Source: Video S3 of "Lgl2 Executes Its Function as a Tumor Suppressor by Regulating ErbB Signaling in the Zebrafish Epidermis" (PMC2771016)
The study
The authors work on zebrafish larvae with and without a functional pen/lgl2 gene, which is a component of the epithelial apico-basal polarity machinery. They ask what this gene does in the epidermis, using cell transplantation, live imaging, antibody staining, expression profiling and inhibitors of growth factor receptors.

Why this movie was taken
It is the wild-type film of a pair, the other showing a pen/lgl2 mutant. The larva is wild type for lgl2, 5 days post fertilization, and carries the transgene tg(ΔNp63::Gal4,UAS::GFP), which drives GFP in basal epidermal cells of the skin. There is one panel, shown in greyscale; bright signal is GFP. It is a time-lapse of 240 minutes at 1-min intervals (240 frames), played at 10 frames per second. The settings are written as "25×1-min interval"; the 25× is probably the magnification, but this is not spelled out. No clock or scale bar is visible in the first and last frames.

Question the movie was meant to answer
How do the shape, outline and position of individual basal epidermal cells behave over four hours in a wild-type larva?

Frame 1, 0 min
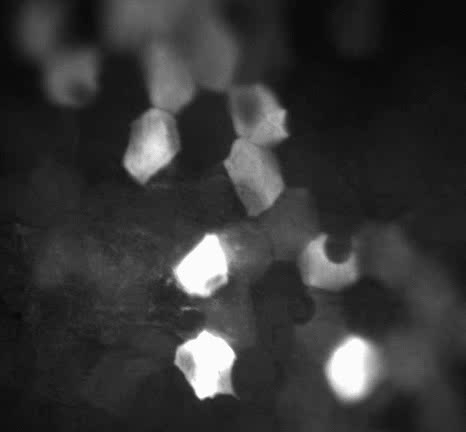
The larval zebrafish epidermis at 5 days is a two-layered sheet: flat periderm faces the water, and beneath it basal keratinocytes sit on the basement membrane. From other work, basal cells hold their neighbours through cadherin junctions and desmosomes and, at about this age, anchor to the matrix through hemidesmosomes, whose formation requires Lgl2 [PMC6975926]. A settled basal cell should therefore keep a compact outline and its neighbours; loss of anchorage or polarity could free it to change shape or move. This wild-type film sets the baseline for how much of that occurs normally.

The ΔNp63-driven GFP marks scattered basal cells at very different levels, probably because Gal4/UAS expression is mosaic, so single outlines stand out among dim or unlabelled neighbours that fill the gaps. Most sharply focused cells are polygonal, with straight sides and corners where neighbours presumably meet, as expected in a packed epithelium. None has an obvious long protrusion, although one very bright cell has a pointed, concave edge. Another is crescent-shaped around a smooth, round, unlabelled space, perhaps occupied by an ionocyte or mucous cell pressing into it. The brightest cells are largely saturated, but the two central ones each keep a dimmer patch near one edge, where the cell may be thin or indented. One frame shows cohesive form, but cannot yet show stability.

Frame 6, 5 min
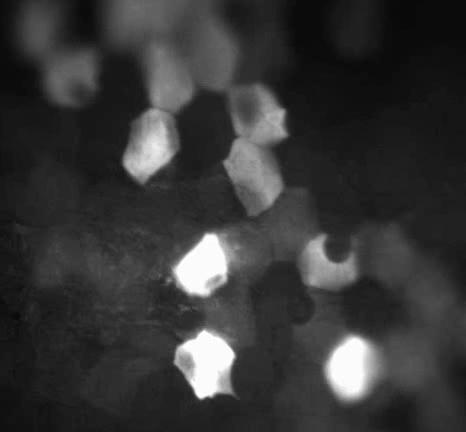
The labelled basal cells hold still over these five minutes: each keeps its outline, corners and position relative to its neighbours, with no cell seen extending, retracting, dividing or leaving the layer. In other work, fish keratocytes freed from the skin crawl several micrometres per minute and remodel their leading edges within a minute or two. Movement on that scale should already show here, so these cells are not behaving like free, crawling keratocytes, although slower drift or neighbour exchange cannot yet be excluded.

The pointed, concave corner of the very bright cell also persists unchanged, which makes an actively cycling protrusion less likely; it is probably a fixed contact point where the cell is held by, or fitted around, its neighbours. The crescent-shaped cell likewise keeps the same smooth curve around its round gap, suggesting a stable fit with whatever occupies it. Junctions and matrix anchorage could both account for this stillness, but GFP filling the cells cannot tell them apart.

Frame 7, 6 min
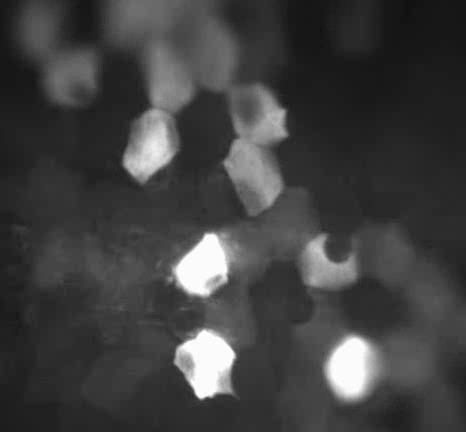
The basal cells stay in place over this further minute: each labelled cell keeps its corners, its straight sides and its spacing from the others, and the crescent-shaped cell still fits closely around its round unlabelled space. The slight brightening of the dim areas spreads across nearly the whole field while cell edges stay put, so it is better read as an imaging or display shift than as cells switching on more GFP, which would take longer and differ from cell to cell.

The two saturated polygonal central cells each keep their dimmer patch near one edge, in the same place in both frames. These may be thinner parts of the cell or spots indented by a neighbour, and their persistence hints that the cell body is not being reshaped at this timescale. One minute adds little about slower movement.

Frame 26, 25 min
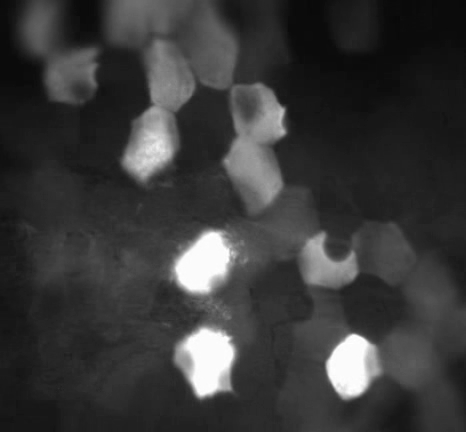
The basal cells keep their places and neighbours over these 19 minutes. The touching pairs stay in contact, the crescent-shaped cell still wraps the same round gap, and no labelled cell divides, leaves or visibly changes partner. Even slow crawling at a fraction of a micrometre per minute would probably have begun to open or close spaces between cells by now, so the stillness points to a sheet held by its junctions and matrix.

The apparent shape changes probably come from a gradual focus shift across the curved skin: outlying cells sharpen while the two bright central cells blur and gain a speckled fringe, so that fringe should not be read as filopodia or blebbing. With better focus, the bright cell that looked oval proves to be angular, and a cell at the edge of the labelled group shows a notched, concave side. Concave borders therefore occur in several stationary cells, supporting the earlier idea that they reflect fitting around neighbours rather than protrusion.

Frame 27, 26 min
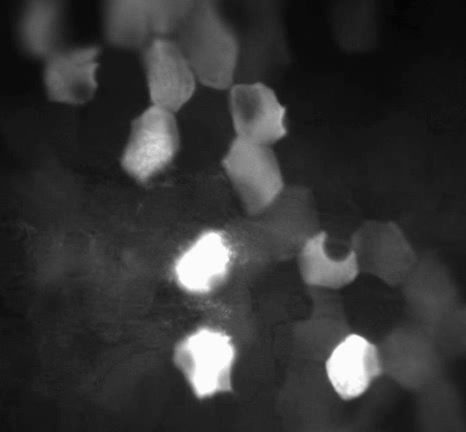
The basal cells hold their shapes and contacts over this minute. The paired cells stay joined at the same short border, the small pointed corner of the lower partner neither lengthens nor withdraws, and the notched cell keeps both tips of its concave side. That corner is probably a junctional vertex shared with unlabelled neighbours, since a working protrusion could change visibly within a minute.

The speckle beside the brightest cells softens a little and rearranges while the cell bodies stay put. Part of that softening is not biological, because the whole field dims at this same step, including areas far from any labelled cell, so weaker speckle in several places at once says little about its source. Its position at the saturated borders and its changing pattern would fit GFP light scattered by the overlying surface, perhaps by periderm microridges. Very fine projections at the saturated borders cannot be ruled out, but nothing here shows a cell advancing or retracting an edge.

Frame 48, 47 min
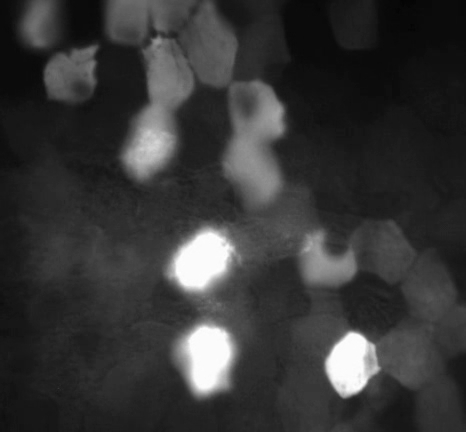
The basal cells remain locked in their arrangement for another 21 minutes: labelled neighbours stay paired, the crescent-shaped cell still fits its gap, and none divides or leaves. As focus continues to shift, the outlying dim cells prove to be polygons sharing straight borders, so cells that had looked isolated or smeared belong to a close-packed sheet.

Where several labelled cells meet, a narrow dark seam with a beaded, scalloped edge sharpens between them. It may be intercellular space crossed by fine, desmosome-linked contacts, which are known in other keratinocytes, but cytoplasmic GFP cannot show the junctions. Faint curved striations over an unlabelled patch strengthen the idea that periderm microridges contribute to the surface texture, and the crescent-shaped cell gains similar speckle as its body blurs.

One outlying cell's upper edge becomes more jagged and its corner more pointed. Small local remodelling is possible, but sharpening focus could explain this, and the cell does not advance.

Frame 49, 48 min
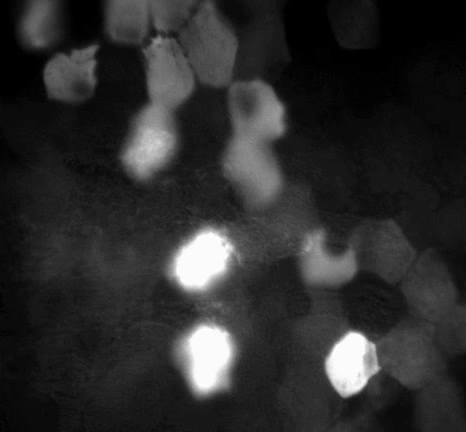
The basal cells do not visibly move or reshape over this minute, and each keeps its neighbours. The jagged upper edge and pointed corner of the outlying cell, which left local remodelling open in the last note, keep the same notches and tip. A ruffling lamella would probably have changed within a minute, so this looks like a settled border, although slower remodelling remains possible.

The beaded seam among the grouped cells also keeps its scalloped outline, as expected if stable adhesions hold the membranes on either side, though GFP cannot identify them. The fine streak beside one saturated cell persists without extending, giving no sign of an advancing protrusion. The dim regions darken together while borders stay put, so this is an imaging change rather than GFP loss from individual cells.

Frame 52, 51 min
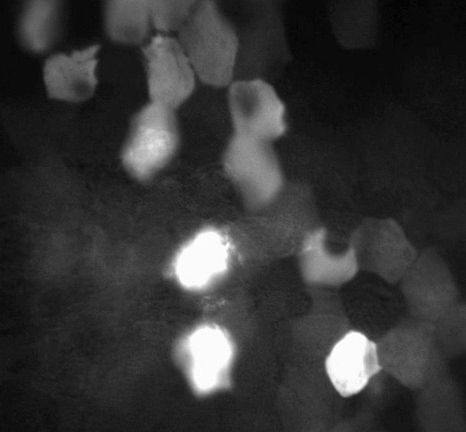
The basal cells remain in place through these three minutes, keeping their corners, shared borders and the crescent-shaped cell's fit around its gap. The fine streak beside one saturated cell still does not lengthen, which further weakens the case for a growing protrusion there.

What changes is a small textured patch between the two brightest central cells. It goes from a diffuse smudge to a compact spot, then to short curved lines, while the cell bodies beside it hold still. This could belong to the overlying periderm, whose actin-based microridges are known from other work to bend, break and rejoin within minutes [PMC4309568], and could scatter GFP light from below. Slight focus change would look similar, and fine basal-cell projections are not excluded. At 51 minutes the dim areas also brighten together and the whole picture turns grainier, so the finest lines in that frame, including the fainter streak on the crescent-shaped cell's outer arm, are weak evidence. If the periderm reading is right, an active outer surface sits over a quiet basal layer.

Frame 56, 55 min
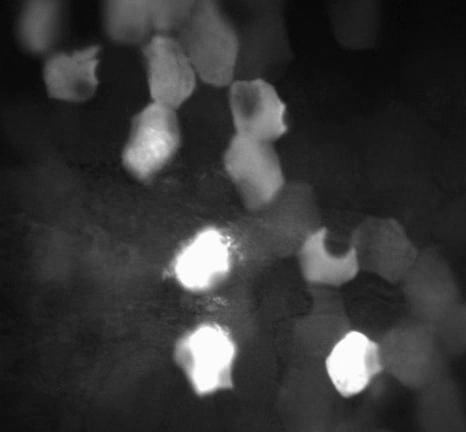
The basal cells stay anchored among the same neighbours over these four minutes, and what changes is mainly the depth being viewed. The central cells and the joined pair sharpen while the outermost labelled cells blur. The dark seam between the grouped cells fades with that blur, so it gives no evidence that the cells closed a gap.

The crescent-shaped cell's arm loses its speckle just as its smooth edge comes into focus, with the curve around its gap unchanged. This supports the speckle lying above the cell body, probably at the periderm. The lower of the two brightest central cells again shows its concave side and pointed corner, so both survived the blurred period.

The specks beside the other brightest cell become crisper and rearrange, as does the patch between the two, while neither cell body advances. Microridge turnover fits, but shifting focus or fine basal-cell projections remain possible.

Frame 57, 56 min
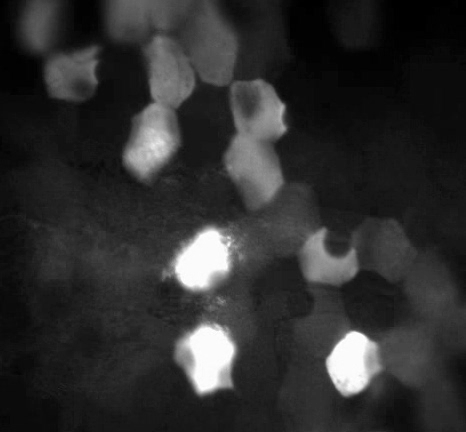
The basal cells hold still through this minute: the labelled pairs keep their shared borders, the lower central cell keeps its pointed corner, and the crescent-shaped cell keeps both arms around its gap. The dimly labelled cell just below the crescent is narrow-waisted, with its sides curving in around darker neighbours, and this outline is also unchanged. Weakly labelled cells therefore show the same fitted, concave borders as bright ones, which fits a packing explanation better than protrusion.

The textured patch between the two brightest central cells dims, but so does the entire field by the same amount, and the patch keeps its contrast. Its lines shift slightly, no more than in most other minutes, while the cell edges on either side neither advance nor withdraw, so this step gives no sign of the surface texture being dismantled.

Small dark spots near the lower end of the third saturated cell stay in roughly the same place. They may be GFP-excluding vesicles or surface indentations, and give no sign that the cell body is being reorganised.

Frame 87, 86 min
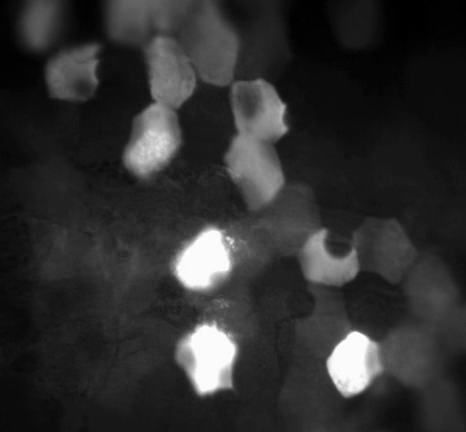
The basal cells stay locked in place for another half hour, making 86 minutes in which no labelled cell has been seen dividing, leaving or changing neighbours. The pairs keep their shared borders, the crescent-shaped cell keeps its fit around the gap, and the narrow-waisted cell below it keeps its curved sides and the dark seam beside it. Junctions and matrix anchorage are probably holding the whole sheet, bright and dim cells alike.

The lower central cell's pointed corner shows a fine tapered tip at about 61 to 66 minutes that is less distinct later. The same tip was present in the first 20 minutes and becomes faint whenever this cell blurs, so it is better read as a fixed corner than as a new extension. At that same sharp focus, the upper central cell's dimmer patch is again broad and bordered by a thin bright rim, as at the start, so the bite-like gap seen at its edge in blurred frames is this patch with its rim lost.

The speckle beside the upper central cell goes from diffuse to a few compact bright spots by 81 to 86 minutes, while specks on its opposite side fade. Its cell body does not advance, so periderm microridge remodelling remains plausible, with focus change or fine basal projections still not excluded.

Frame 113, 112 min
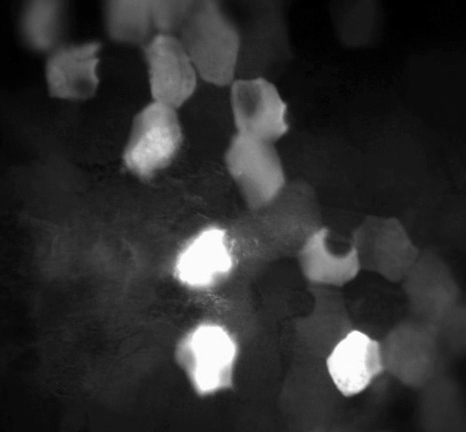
The basal sheet still holds its arrangement after nearly two hours: every pair keeps its shared border, the crescent-shaped cell keeps its gap, and no labelled cell divides or leaves. With neighbour exchange still absent over this longer span, adhesion and anchorage probably keep each cell in its place.

The fine texture keeps changing around these fixed cells. The compact spots beside the upper central cell break up by about 99 minutes, then faint short streaks lie farther out over its dim neighbour. The patch between the central cells thins, then becomes a broader mesh by 108 to 112 minutes, while the fringe atop the lower cell smooths. Streaks also appear over unlabelled territory, which favours remodelling periderm microridges, though uneven focus drift could contribute.

The upper central cell's corner beside the former spots looks squarer from about 99 minutes. This could be slight local reshaping of its border, but saturation and scattered light make it uncertain, and the cell does not migrate.

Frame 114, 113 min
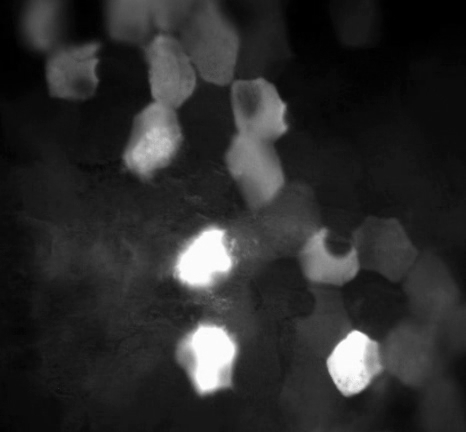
The basal cells do not measurably move or reshape over this minute. Each labelled cell keeps its corners and neighbours, and the crescent-shaped cell keeps both arms around its gap. The upper central cell's squarer corner, flagged last time as possible local reshaping, is the same in both frames. An actively ruffling edge would probably have shifted, so any reshaping there was slow or has already settled.

The mesh between the two central cells looks fainter, but the whole field dims together at this step and the mesh keeps its contrast, so it has not truly faded. Its lines regroup about as much as in any other minute, while the cell edges on either side stay put and the short streaks over the upper cell's dim neighbour stay in nearly the same places. That steady turnover beside fixed borders fits periderm microridge remodelling, but one minute, with a brightness step in it, cannot separate this from small focus changes.

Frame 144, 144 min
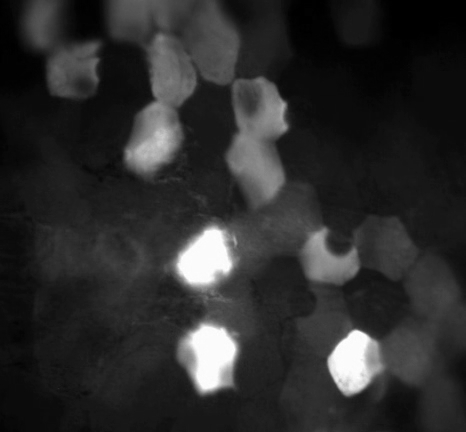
The basal cells keep their places for another 31 minutes: the paired cells stay joined, the crescent-shaped cell keeps its gap, and no labelled cell divides, leaves or changes neighbours. Adhesion and anchorage probably continue to hold the sheet.

The upper central cell may be starting a local change. The dimmer patch at its lower edge, broad since the start and looking like a wide bite while the cell is blurred, begins to narrow from about 129 minutes and is a small notch by 144, as bright cytoplasm closes in from the side. The lower central cell's dimmer patches do not change, so this is probably not just focus or brightness. The upper cell could be thickening there or spreading past a neighbour that indents it.

The surrounding texture changes more. The mesh between the central cells thins to a few short lines during this interval, and fine streaks appear below the grainy cell nearer the paired group as its interior smooths. These shifts overlap in time at separate sites, so focus probably contributes more than I allowed at 113 minutes, although periderm microridge remodelling remains plausible, especially for streaks over unlabelled territory.

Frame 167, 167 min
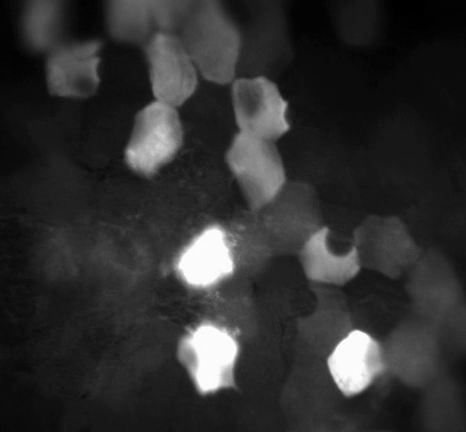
The upper central cell fills in the dimmer patch at its lower edge during these 23 minutes. The notch left at 144 minutes shrinks steadily and is nearly closed by 163 to 167, while the lower central cell's dimmer patches stay as they were, which argues against a focus or brightness change as the whole cause. The cell may have thickened there or spread over an indentation, or an unlabelled neighbour pressing into it may have withdrawn; GFP filling one cell cannot tell which. This is a local adjustment of one border, without movement of the cell.

The rest of the sheet stays fixed: pairs remain joined, the crescent-shaped cell keeps its gap, and no labelled cell divides, leaves or swaps neighbours. Adhesion and anchorage probably still hold it, now for 167 minutes.

Around these cells, the short streak flanking the upper central cell disappears by 148 minutes and specks return there by 167. Meanwhile, a thin streak at the lower cell's shoulder condenses into a bright spot by 159 to 163 minutes, then breaks up. This different timing at nearby sites fits periderm microridge remodelling better than focus drift alone, though fine, short-lived basal projections are not excluded.

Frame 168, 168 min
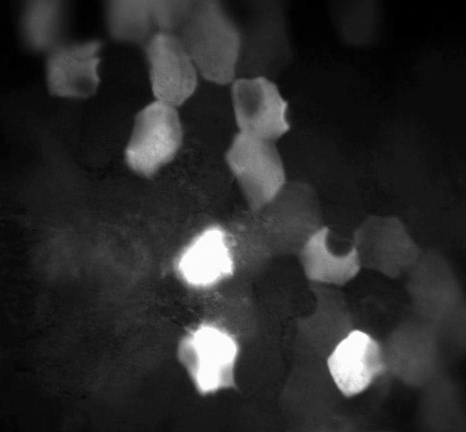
The basal cells keep their places and contacts through this minute. The joined pairs share the same borders, the crescent-shaped cell still encloses its gap, and the lower central cell's pointed corner neither extends nor withdraws, so the sheet shows no sign of loosening. The upper central cell's filled edge stays filled.

The fine texture at the lower central cell's shoulder changes faster: the specks remaining there at 167 minutes fade into a faint fringe, while the cell's side stays put. Beside the upper central cell, the specks persist but look more like a small loop. Periderm microridge remodelling could do this within a minute. However, the whole field dims and turns grainier at this step, so faint details are less reliable than the cell outlines. The dark spots near the lower end of the third saturated cell remain in place, which favours lasting features of that cell, either GFP-excluding vesicles or surface relief. Fine basal projections remain unexcluded, but no cell body follows the texture changes.

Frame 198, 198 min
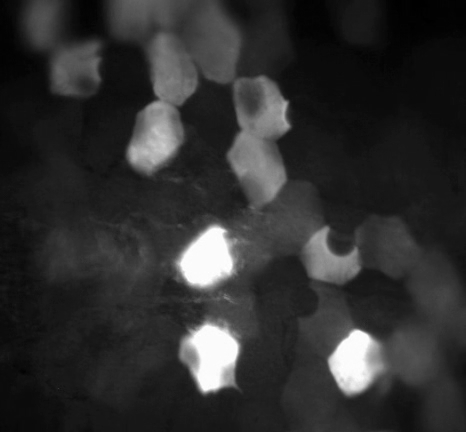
The basal cells remain anchored for another 30 minutes, now 198 in all. The joined pairs keep their borders, the crescent-shaped cell keeps its smooth fit around the gap, and no labelled cell divides, leaves or swaps neighbours. The slight displacement, a few hundredths of a cell width, is shared by the field, so the larva or stage probably moved, not the cells within the sheet. The upper central cell's lower edge stays filled, with only a narrow cleft showing at times, so that local adjustment has lasted.

The surface texture stays active. Between the two central cells, scattered specks form a thin line by 178 minutes, regroup into brighter patches, and end as short, nearly parallel streaks. A small spike at the lower cell's shoulder at 178 minutes is gone by 183, while the cell's side holds. Curved streaks also lie over unlabelled territory, which favours remodelling periderm microridges, though short-lived basal projections and focus remain possible.

The third saturated cell's dark spots stay in roughly the same place, so they are probably lasting features; their identity remains unknown.

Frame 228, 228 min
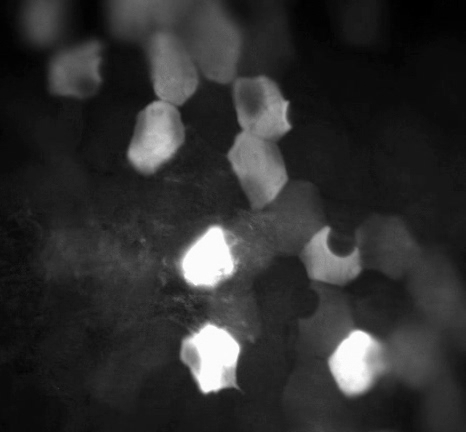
The basal cells stay in place for another 30 minutes, now 228 in all: pairs remain joined, the crescent-shaped cell keeps its gap, and no labelled cell divides, leaves or swaps neighbours. Adhesion and anchorage probably still hold the sheet.

The upper central cell's ragged side smooths by about 213 minutes without the body shifting, so that raggedness was probably overlying texture rather than basal protrusion. From about 218 minutes, as this cell comes back into better focus, a narrow cleft shows at its lower edge, but the broad dimmer patch that was there in the first two hours does not reopen. The filling seen by 167 minutes has therefore held, and the cleft may mark where the newly filled part meets the rest of the cell or a small remaining indentation.

The lower cell's tuft reorganises into separate streaks by 208 to 213 minutes, then fades to a few lines, and mottling spreads over unlabelled territory by 228. Periderm microridge remodelling could explain this, but the third saturated cell and its dark spots blur meanwhile, so focus contributes. The lower cell's tapered tip looks sharper without clearly lengthening.

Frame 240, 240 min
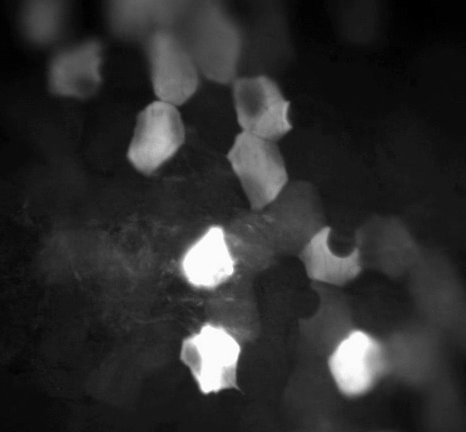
The basal cells finish the four hours in almost the arrangement they began with. Over these last 12 minutes the pairs stay joined, the crescent-shaped cell keeps its gap, and the upper central cell's lower edge stays filled apart from a narrow cleft. Across the film, no labelled cell was seen dividing, leaving or swapping neighbours. Adhesion and matrix anchorage probably hold this wild-type sheet, although cytoplasmic GFP shows neither directly.

The upper central cell ends with one lasting difference: the broad dimmer patch it carried at the start is gone, although focus on this cell is again nearly as good as it was at about 66 minutes, when the patch was plain. The lower central cell still has its own dimmer patches, and its tapered tip keeps its length and direction. A settled basal cell can therefore apparently adjust a small part of its form without moving.

The surface texture still turns over: specks between the central cells brighten by about 236 minutes and become short, nearly parallel streaks by 240, while lines at the lower cell's shoulder shrink to a low fringe. The cell bodies do not follow, so periderm microridge remodelling above a quiet basal layer remains the best guess, with focus and fine basal projections not excluded.

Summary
The larval epidermis keeps its basal keratinocytes packed beneath the periderm, where cell junctions and matrix anchorage are known from other work to hold them. Over 240 minutes this wild-type sheet stayed in place: no labelled cell was seen dividing, leaving or exchanging neighbours. Cells looked polygonal at 0 min, and when a focus shift sharpened the outlying cells at 47 min, they too shared straight borders. Concave sides, pointed corners and the crescent around its round gap persisted, so they probably reflect fitting against neighbours. The lower central cell's tapered tip kept its length and direction when in focus. One local change did occur: the upper central cell's broad dimmer patch, present from 0 min, filled in between about 129 and 167 min and stayed filled apart from a narrow cleft. All cells shared a slow displacement of about 15% of a cell width, probably movement of larva or stage. Fine texture changed throughout, often within minutes, perhaps as periderm microridges turned over above a quiet basal layer. Several sudden field-wide brightness steps (for example at 6, 48, 51 and 56 min) are imaging or display effects. Adhesion and anchorage are inferred, since cytoplasmic GFP shows neither.

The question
Individual basal cells kept their outline and relative position for four hours, and nearly all kept their shape. The movie answers clearly for cell bodies: relative to the sheet, tracked cells shifted by no more than about 5% of a cell width, which focus change alone could produce. The exception is the small filled patch in one cell. The answer is only partial for fine edges, since saturation, scattered light and drifting focus, plain at 47 min, could hide small notches or thin projections. The paired mutant film shows what loss of this stability looks like: labelled cells there stretch, extend protrusions and move within about 30 min. A shorter film of wild-type basal cells is also static. A few larvae show how still these cells can be, but not how much larvae vary, and replicates are needed before the difference is credited to Lgl2.

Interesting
1. Fine streaks and specks rearrange over stationary cells and unlabelled territory (47, 56, 240 min). Between the central cells the pattern has largely changed within 5 to 20 minutes, while cell outlines barely change. Periderm microridges may remodel independently of the basal layer. Confidence is moderate, since focus drift or basal projections could contribute. Confocal stacks with periderm-specific actin and basal membrane reporters would separate these.

2. The crescent-shaped cell keeps a smooth curve around a round unlabelled space throughout. An ionocyte or mucous cell may occupy a stable niche there. The fit's stability is quite certain, the occupant's identity a guess. Ionocyte and mucous-cell markers would identify it, and laser ablation would test whether the basal cell then fills the gap.

3. The upper central cell fills its dimmer patch within about 40 minutes, while the lower central cell's patches and the dim oval in the upper cell of the joined pair persist. The cell may have thickened or spread there, or an unlabelled neighbour may have withdrawn. The change is quite certain, because it holds at matching focus (66 and 240 min); its cause is unknown. Membrane and nuclear labels in optical sections, with a marker for unlabelled neighbours, would distinguish these.

